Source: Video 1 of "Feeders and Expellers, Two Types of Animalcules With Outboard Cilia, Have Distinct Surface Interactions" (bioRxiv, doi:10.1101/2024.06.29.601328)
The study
The authors ask how swimmers with cilia set to either side of the body axis move the surrounding fluid and interact with solid surfaces. Their experimental organism is the rotifer Brachionus plicatilis (strain 5010/4), a multicellular animal about 210 µm long and 90 µm wide, with a dense array of cilia at the front end and a tail at the rear.

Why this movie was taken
It belongs to the flow measurements around a freely swimming rotifer. Single-panel brightfield view, ×10 objective, inverted microscope; no fluorescent marker. The medium (marine f/2) contains polystyrene tracer particles, the small dark specks, whose motion is used for particle image velocimetry. The chamber is two coverslips separated by a spacer. Recorded at 500 frames per second; the printed clock runs from 0.000 to 1.000 s. About half the frames may be duplicates. Scale bar 0.1 mm. The text also cites Video 1 for behaviour at the surface, but the tracers and clock fit the flow measurement.

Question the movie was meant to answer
How does the rotifer move through the field, and how does the fluid around it move?

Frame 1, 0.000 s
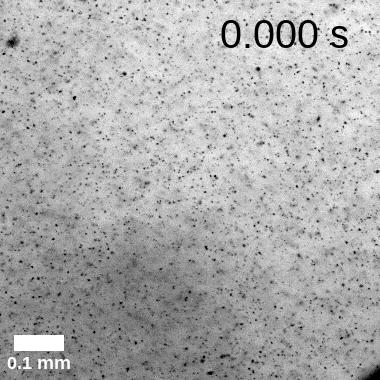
The system is a whole animal and the water it drives. *Brachionus plicatilis* carries a crown of cilia, the corona, at its head; behind it lie the trunk, stiffened by a lorica, and a retractile foot, the "tail" of the background. In rotifers generally, coronal cilia beat in coordinated waves that sweep water backward past the head. The same beating pulls the animal forward and brings in algae to eat. At this size and at typical swimming speeds of a fraction of a millimetre to about a millimetre per second, viscosity dominates, so flow should rise and fade almost together with ciliary forcing. With thrust at the front, split to either side of the axis, and drag spread along the trunk, the open question is what pattern of flow surrounds the body.

At this moment no identifiable rotifer is in view: an animal 210 µm long would span over a quarter of the field. The tracers are scattered throughout the water, ready to report its motion, but a single frame cannot show whether they are already moving. The dense, dark edge cut off at the lower right corner may be the leading part of an arriving rotifer, though no cilia or body outline confirm this. The broad, soft shading is probably uneven illumination or something out of focus.

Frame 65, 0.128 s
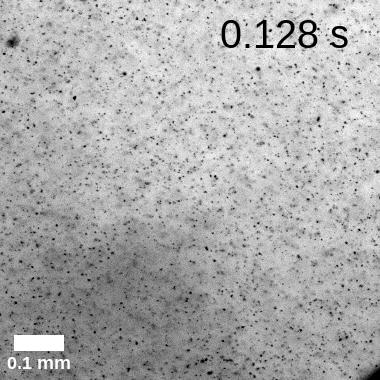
The water is already being drawn, weakly but coherently, toward a point just beyond the lower edge, so ciliary forcing outside the view is probably reaching this field. Tracers close to that edge move toward it at about 50 µm/s in the first half of the interval and 75 µm/s in the second. Those on either side converge on the same point, at roughly 10 to 30 µm/s. About 170 µm from the edge the flow is only 15–25 µm/s, and across the far half of the field it is a few micrometres per second, so most tracers there keep their positions.

A shared convergence that strengthens with time is neither Brownian motion nor uniform drift. It fits an approaching animal that draws water toward its head, although nothing yet identifies the source.

No rotifer has entered. An animal swimming at 0.5 to 1 mm/s would cover roughly 60 to 130 µm in this time, yet the dark corner edge has not moved. My earlier suggestion that it might be an arriving rotifer now looks wrong; it is probably a fixed edge of the optics. Only the far part of the field serves as a near-quiet baseline.

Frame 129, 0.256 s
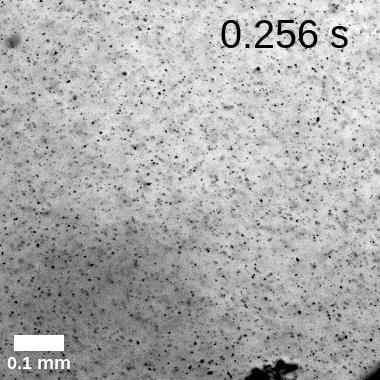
A rotifer is now swimming into view head first, most likely pulled forward by its coronal cilia. The leading end appears at the lower edge by about 0.21 s and advances some 30 µm by 0.256 s, roughly 0.7 mm/s. Its lobed, uneven front is about 110 µm across, close to the 90 µm body width and consistent with a spread corona, although individual cilia are not resolved. One side of the front crosses the edge before the other, so the animal may be tilted or rolling as it swims.

The water ahead is clearly drawn toward it. Even before the head appears, tracers some 90 µm inside the edge stream toward it at about 0.1 mm/s, rising to 0.13 mm/s as it arrives, while tracers to one side converge at about 0.05–0.06 mm/s. The inflow fades to 15–30 µm/s some 330 µm from the edge. This is the flow that was converging earlier, now stronger, and it points to the corona as its source: a body merely pushed through water would drive the fluid ahead of it forward. The dark corner stays fixed, confirming it was not the arriving animal.

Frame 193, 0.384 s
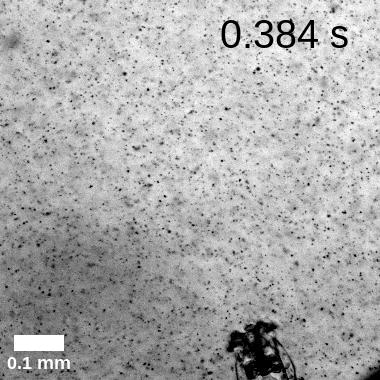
The rotifer keeps swimming steadily, most likely pulled by its coronal cilia. Its front advances about 80 µm in 0.128 s, roughly 0.65 mm/s or three body lengths per second, without an obvious pause. Its path slants across the field, and the front lies roughly perpendicular to that path; this fits an oblique heading, so my earlier suggestion of rolling is not needed.

The trunk is now entering view. Thin curved outlines on either side are probably the transparent lorica, while the dark mass inside probably includes the mastax (jaws) and gut.

The corona's flow now shows two parts. Ahead, water moves backward toward the head at about 0.12 mm/s some 90 µm in front of it, fading to about 0.03 mm/s at 300 µm. Beside the corona, on the side that can be measured, water leaves outward and backward at about 0.18 mm/s. Cilia that draw water in along the axis and throw it off to the side would produce this. Individual cilia are not resolved.

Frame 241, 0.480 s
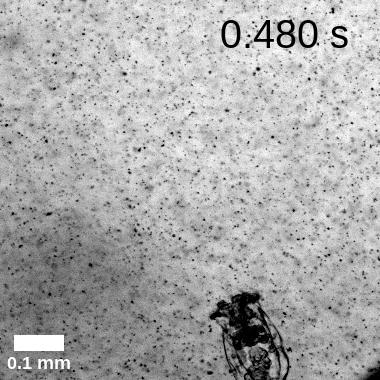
The rotifer keeps swimming at an almost constant rate, as expected if its corona beats continuously against viscous drag. Its head advances about 67 µm in 0.096 s, or 0.7 mm/s, with no visible turn or pause, and the trunk follows along roughly the same oblique heading.

The corona is drawing in water from well ahead and throwing it off on both sides. A tracer about 180 µm ahead and to one side drifts some 13 µm toward the head, roughly 0.14 mm/s, and the disturbance fades with distance. Beside the front of the trunk, water moves outward and backward at about 0.18 mm/s on the lateral-lobe side and 0.24 mm/s on the other. The strongest measurable flow therefore lies level with the corona, where the thrust should act. Flow along the rear trunk cannot be judged yet.

More of the trunk is now visible. Its widening, nested outlines are probably edges of the lorica. The dark mass behind the head fits the mastax, though a food-filled stomach could look similar, and the rounded, textured organ behind it may be stomach or vitellarium (yolk gland). The foot remains out of view.

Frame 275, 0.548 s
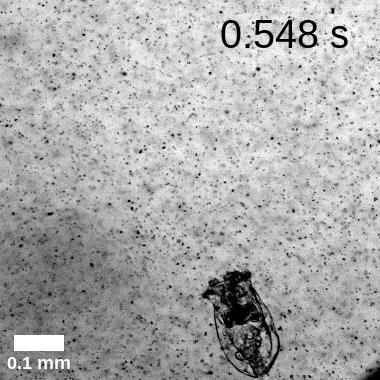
The rotifer keeps swimming at a nearly constant rate, with thrust from its corona most likely balanced by drag along its trunk. The head and lateral lobe both advance about 45 µm in 0.068 s, or roughly 0.66 mm/s, along the same oblique heading without a pause. Its trunk is now almost fully in view, about 210 µm from corona to tapered rear and broadest behind the middle. No extended foot is visible; it may be retracted, out of focus or just beyond the edge. The rounded bodies behind the dark mass fit gut or vitellarium.

The flow now shows where the drawn-in water goes. Ahead, it still moves toward the corona at about 0.15 mm/s some 90 µm away and 0.1 mm/s at 190 µm. Beside the front trunk it is expelled outward and backward at about 0.25 mm/s on both sides. Level with the rear, on the flank opposite the lateral lobe, water turns back inward and forward at about 0.1 mm/s, as trunk drag would produce. One speck beside the trunk travels with the animal and is probably stuck to the lorica, so it reports body motion rather than flow.

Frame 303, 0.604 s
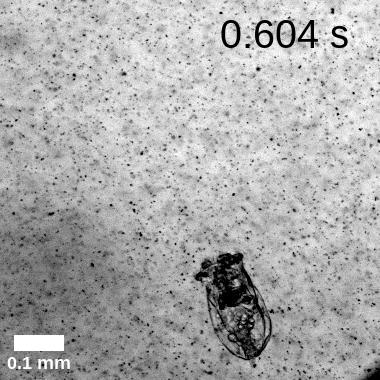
The rotifer still swims as one nearly rigid unit. Its corona, lateral lobe and rear all advance about 39 µm in 0.056 s (0.7 mm/s), matching earlier speeds and implying steady ciliary thrust balanced by drag. The whole animal is now visible and the rear is rounded, with no extended foot. The foot is therefore probably retracted or out of focus rather than beyond the edge; a faint speck behind the rear could be its tip or a particle.

The corona keeps drawing water in from ahead at about 0.14 mm/s and expelling it sideways at about 0.2 mm/s. Far out to the side, about 250 µm from the axis and ahead of the head, the water is almost still, with inflow on its inner side and outflow behind it, so the stream curls around this point. On the flank opposite the lateral lobe, outflow beside mid-trunk gives way to inward and forward flow level with the rear (about 0.1 mm/s), a second curl of opposite sense. The speck nearest the lorica keeps advancing with the animal while its outer neighbours lag, so it may be a stuck particle.

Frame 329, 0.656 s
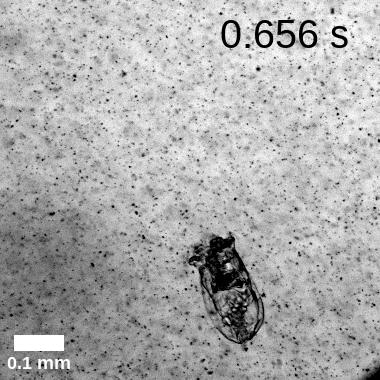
The rotifer keeps swimming at about 0.7 mm/s, consistent with steady ciliary thrust, but may now be rolling slowly about its long axis. Its rear and lateral lobe both advance about 35 µm in 0.052 s along the same heading. Meanwhile, the far corner of the corona becomes more pointed, and the nested lorica outlines draw together on one flank and separate on the other. These gradual changes make my earlier dismissal of rolling too firm; coronal reshaping or tilt through focus could also contribute. Rotifers often rotate as they swim.

The corona still draws in water: a tracer roughly 110 µm ahead moves about 9 µm toward it (0.17 mm/s), and another ahead and to one side drifts about 8 µm inward and backward. Water beside the front trunk still leaves outward and backward, at 0.2–0.27 mm/s. Behind the rear flank opposite the lateral lobe, it closes in and follows the animal at about 0.19 mm/s, a wake dragged along by the passive trunk.

The speck beside the trunk keeps pace with the lorica, favouring attachment over viscous dragging. The one behind the rear also follows, so it may be the foot tip or stuck debris.

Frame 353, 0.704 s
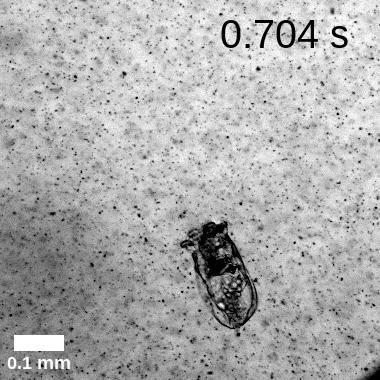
The rotifer keeps swimming steadily on its oblique heading: its rear advances about 33 µm in 0.048 s (0.7 mm/s), as expected if ciliary thrust and trunk drag stay balanced. It is probably also rolling slowly about its long axis. The corona's lateral lobe separates into two rounded projections, the far corner becomes blunter, and the nested lorica outlines continue to shift from one flank to the other. Because trunk and corona change together, rolling fits better than coronal reshaping alone, although tilt through focus could contribute.

The corona still draws in water from ahead (about 0.13 mm/s) and expels it outward and backward on both sides (about 0.26 mm/s). Enough water is now in view behind the animal to see the other half of the pattern: water 60 µm behind the rear follows it at about 0.29 mm/s, and both rear flanks feed this wake from the side at 0.05–0.06 mm/s inward. Thrust at the front and drag at the rear thus drive opposite streams that meet and leave sideways.

The specks beside the trunk and behind the rear keep station with the body, so neither serves as a free flow tracer.

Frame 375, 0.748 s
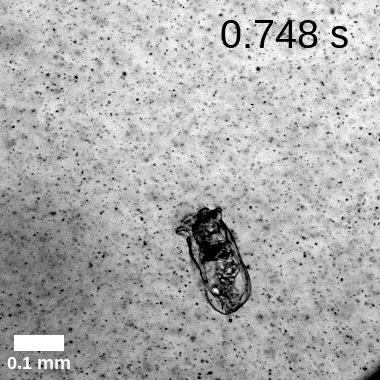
The rotifer keeps swimming steadily, most likely pulled by its corona: head and rear both advance about 30 µm in 0.044 s (0.7 mm/s) along the same heading. Slow rolling probably continues, as the two lateral projections of the corona overlap more and the flank outlines keep shifting, though slight tilt could contribute.

The corona's backward-driven flow is clear on both sides of the head. Beyond the lateral lobe, a tracer moves about 7 µm backward (0.16 mm/s). On the opposite side, water right at the corner of the corona is flung outward and backward at about 0.5 mm/s, the fastest flow in the field outside the water carried along with the body; this places the forcing at the ciliated edge. It slows to about 0.27 mm/s beside the front trunk. Farther ahead, tracers drift about 4 µm toward the animal.

Behind the rear, water follows at about 0.3 mm/s and is fed from both flanks, so the streams turn back on themselves beside the animal. A particle clump ahead of the lateral lobe blurs as the lobe reaches it, perhaps because ciliary flow disperses it or carries it out of focus. The specks accompanying the trunk and rear still move with the body.

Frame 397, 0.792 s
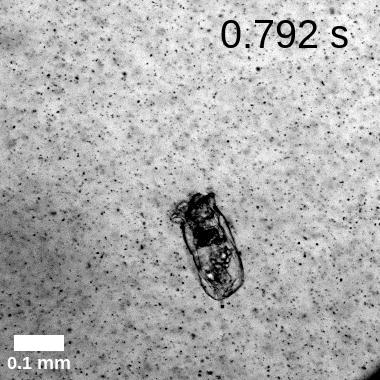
The rotifer keeps swimming steadily, with its head and rear both advancing about 32 µm in 0.044 s (0.7 mm/s) along the same heading, so coronal thrust probably still balances drag. The lorica outlines and the internal organs keep shifting within the body, which fits slow rolling.

The flow has the form of a front-driven "puller". Ahead of the animal, water still moves toward the corona. Beside the head and front trunk it moves outward and backward at about 0.2–0.25 mm/s. Behind the rear it follows the body, at about 0.27 mm/s some 60 µm away and 0.2 mm/s at 110 µm, as trunk drag would produce, and both rear flanks feed this wake. Averaged over nearby frames, the streamlines close into four curls, two out to the sides ahead of the head and two beside the rear. Weakly confined *Chlamydomonas*, also pulled from the front, shows a four-lobed puller flow with lateral vortices (PMC8758135). A single tracer does not complete a loop, because the animal passes on first.

The speck behind the rear keeps station and seems joined to the body by a faint thread, so it is probably tethered debris or the foot tip.

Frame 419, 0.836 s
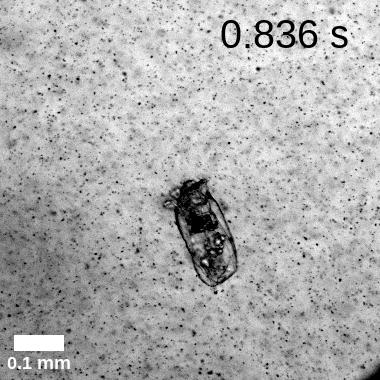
The rotifer keeps swimming steadily: its corona and rear both advance about 30 µm in 0.044 s (0.7 mm/s), so ciliary thrust probably still balances drag. Its path now bends a few degrees farther from its earlier line. The evidence for slow rolling is stronger. The two rounded projections at the side of the corona separate again, the opposite corner sharpens and the rear outline becomes more angular. A speck on the mid-trunk flank also merges into the lorica's edge, as an attached particle would if rotation carried it over the body's face or underside.

The puller flow persists. Ahead, tracers again drift about 4 µm back toward the corona. Beside the front trunk on the lateral-lobe side, water moves roughly 10 µm outward and backward, and one tracer well behind the rear moves about 5 µm forward. Level with the rear, on the side opposite the lateral lobe, water shifts some 2.5 µm inward and 4 µm forward. That is small per step but about 0.1 mm/s and shared by neighbouring tracers on both flanks, so it does represent recirculation into the wake. The speck just behind the rear still travels with the animal.

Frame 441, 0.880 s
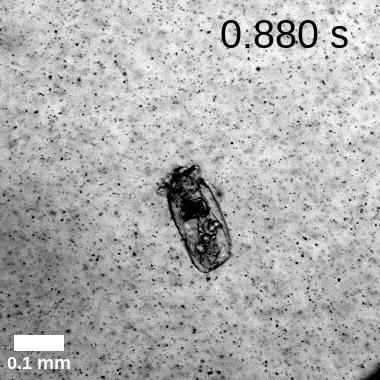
The rotifer keeps swimming at about 0.7 mm/s: corona and rear both advance 32–35 µm in 0.044 s, with no change in heading, so ciliary thrust probably still balances viscous drag. Slow rolling also continues. The paired projections beside the corona become compact and overlap, while the lorica's inner outline on the opposite flank moves farther from its edge. On that flank, a blurred speck separates from the front trunk while nearly keeping pace with it, as attached material or a small projection would when rotation carries it toward the silhouette.

The puller flow remains. Water ahead moves about 5 µm toward the corona, and beside the front trunk it moves about 10 µm outward and backward on both sides. Just behind the rear it follows the animal by about 13 µm (0.29 mm/s), falling off with distance. Level with the rear, water moves inward at about 0.03 mm/s on the lateral-lobe side and 0.08 mm/s on the other while also going forward, so the expelled water beside the head and the wake are linked by curls on both flanks.

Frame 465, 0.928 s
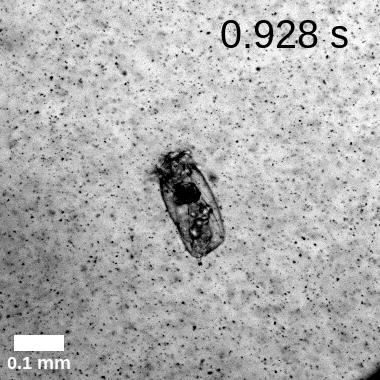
The rotifer is still being pulled steadily forward, probably by its corona: head and rear both advance about 33–35 µm in 0.048 s (0.7 mm/s), with no visible change in heading. Slow rolling also continues. The paired projections beside the corona blur into a ragged tuft, the dark mass (probably the mastax) looks rounder, and the lorica's outlines keep separating on the opposite flank. There, the blurred object beside the front trunk moves clear of the edge while keeping pace with the animal, so it is probably attached rather than carried by the water.

The rear now looks more pointed, and a short stalk joins it to the trailing speck. This supports a physical attachment, but not whether it is debris or a foot tip.

The puller flow persists around the rolling body. Water leaves beside the front trunk at about 0.18–0.22 mm/s. Behind the rear it follows at about 0.3 mm/s at 60 µm and 0.2 mm/s at 110 µm, fed from both flanks. Distant tracers hardly move. The pattern has not weakened or changed form as a different side of the corona turns into the imaging plane.

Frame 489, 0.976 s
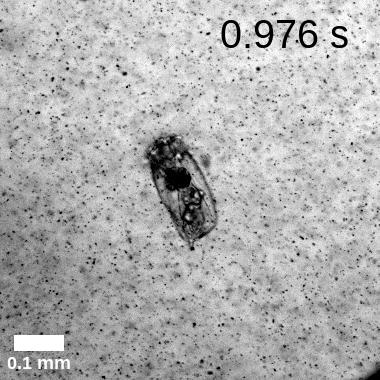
The rotifer is still swimming steadily, most likely pulled by its corona: the dark mass and rear both advance about 33–35 µm in 0.048 s (0.7 mm/s) along nearly the same heading. Slow rolling probably continues. The ragged tuft beside the corona shrinks into a more compact, rounded front, while the blurred object beside the front trunk keeps pace but grows broader and fainter, as an attached piece would if rotation carried it farther from focus.

The stalk at the rear is now clearer, and the body tapers into it with the speck at its tip. This makes a short, mostly retracted foot carrying a particle more plausible, though a debris thread remains possible.

The puller flow holds: water approaches the head at about 0.14 mm/s, leaves beside the front trunk at about 0.2 mm/s and follows the rear at about 0.3 mm/s. The backward part of the side stream is now weaker than at mid-movie (about 0.05 against 0.1 mm/s) while its outward part is similar. The slight change of heading relative to the body, or the turn of the corona out of the plane, could cause this.

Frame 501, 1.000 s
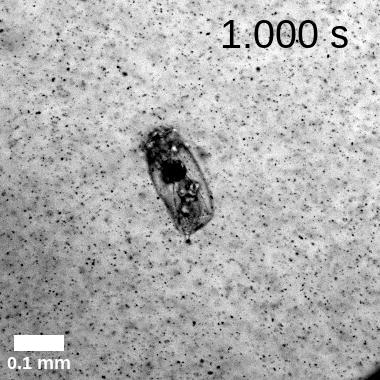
The rotifer keeps swimming at about 0.7 mm/s to the end of the movie: the dark internal mass and the speck at the foot both advance 16–17 µm in 0.024 s along the same heading, so coronal thrust probably still balances viscous drag. A ragged tuft reappears at one side of the corona, which could be cilia or coronal lobes turning into view as the body rolls. The blurred object beside the front trunk keeps pace but shrinks from a broad patch to a small streak. My earlier idea that rotation was carrying it steadily out of focus is therefore weakened; it may be snagged debris or a flexible projection.

The puller flow is intact at the end. Tracers ahead and to one side drift about 2 µm toward the head; water is expelled beside the front trunk at 0.17–0.2 mm/s, drawn inward beside the rear and dragged forward behind it, at about 0.3 mm/s close to the body and 0.1 mm/s some 190 µm away. The front cilia thus pull water in and send it out sideways, the trunk drags water along, and the two streams curl into each other on both flanks. No single tracer completes a loop before the animal moves on.

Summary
A rotifer swims through viscous water by beating the cilia of its corona, which most likely pull the trunk along from the front. Its influence precedes it: even before 0.2 s, with no animal in view, tracers converged on the edge where it later appeared, at 0.05 to 0.13 mm/s near that edge, while the far half of the field stayed nearly still. The head entered at about 0.21 s, and the whole animal was in view by 0.604 s. From 0.480 to 1.000 s it advanced about 365 µm, or 0.7 mm/s (over three body lengths per second), with no pause or sharp turn. This steadiness fits continuous ciliary thrust balanced by drag.

The flow kept one form throughout. Water ahead moved toward the corona (about 0.13 mm/s at 90 µm), left outward and backward beside the front trunk (about 0.2–0.27 mm/s, up to 0.5 mm/s at the coronal edge), and followed behind the rear (about 0.3 mm/s at 60 µm). The lorica outlines, organs and coronal projections shifted together from about 0.656 s, probably because the animal rolled slowly. Individual cilia were never resolved, so the corona's role is inferred from anatomy and flow.

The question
The animal travels head first at about 0.7 mm/s on a nearly straight oblique path (0.480–1.000 s). The fluid around it moves as expected for a puller: inflow from ahead, outflow at the sides and a forward wake behind. Averaged over 0.64–1.00 s, the streamlines curl into four lobes, two out to the sides ahead of the head (centres roughly 200 µm from the axis) and two beside the rear (roughly 150 µm). Water just in front of the head is pushed forward, and the axial flow reverses some 35 µm ahead of it. A four-lobed flow and a stagnation point in front are also known from weakly confined *Chlamydomonas* (PMC8758135). These are averaged flows in one plane, blurred over depth, between two coverslips; no single tracer completes a loop, and flow out of the plane is unknown. The movie shows no identifiable encounter with a surface, so it does not address behaviour there.

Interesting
1. The rotifer probably rolls as it swims (0.656–1.000 s), and its path bends by about 5° after 0.79 s. This could be part of a helical course, which would turn the two ciliated sides in and out of the imaging plane. The backward part of the side stream weakens late in the movie (from about 0.1 to 0.05 mm/s), which would fit. I am fairly confident of the roll, but not of the helix. Longer tracks from two viewing angles would test both.

2. The rear tapers into a short stalk with a speck at its tip (0.928–1.000 s). A mostly retracted foot holding a particle would fit, and retraction might reduce drag; a debris thread is also possible. My confidence is low to moderate. Higher magnification, and speed compared between foot-out and foot-in swimming, would help.

3. The dark mass, probably the mastax but possibly a food-filled stomach, changes from a broad block (about 80 µm wide at 0.480 s) to a compact round body (about 55–60 µm by 0.9–1.0 s). Rolling is the likeliest cause, but jaw movement or handling of swallowed tracers could contribute. My confidence in feeding is low. Fluorescent beads and high-speed imaging of a tethered animal would separate these.

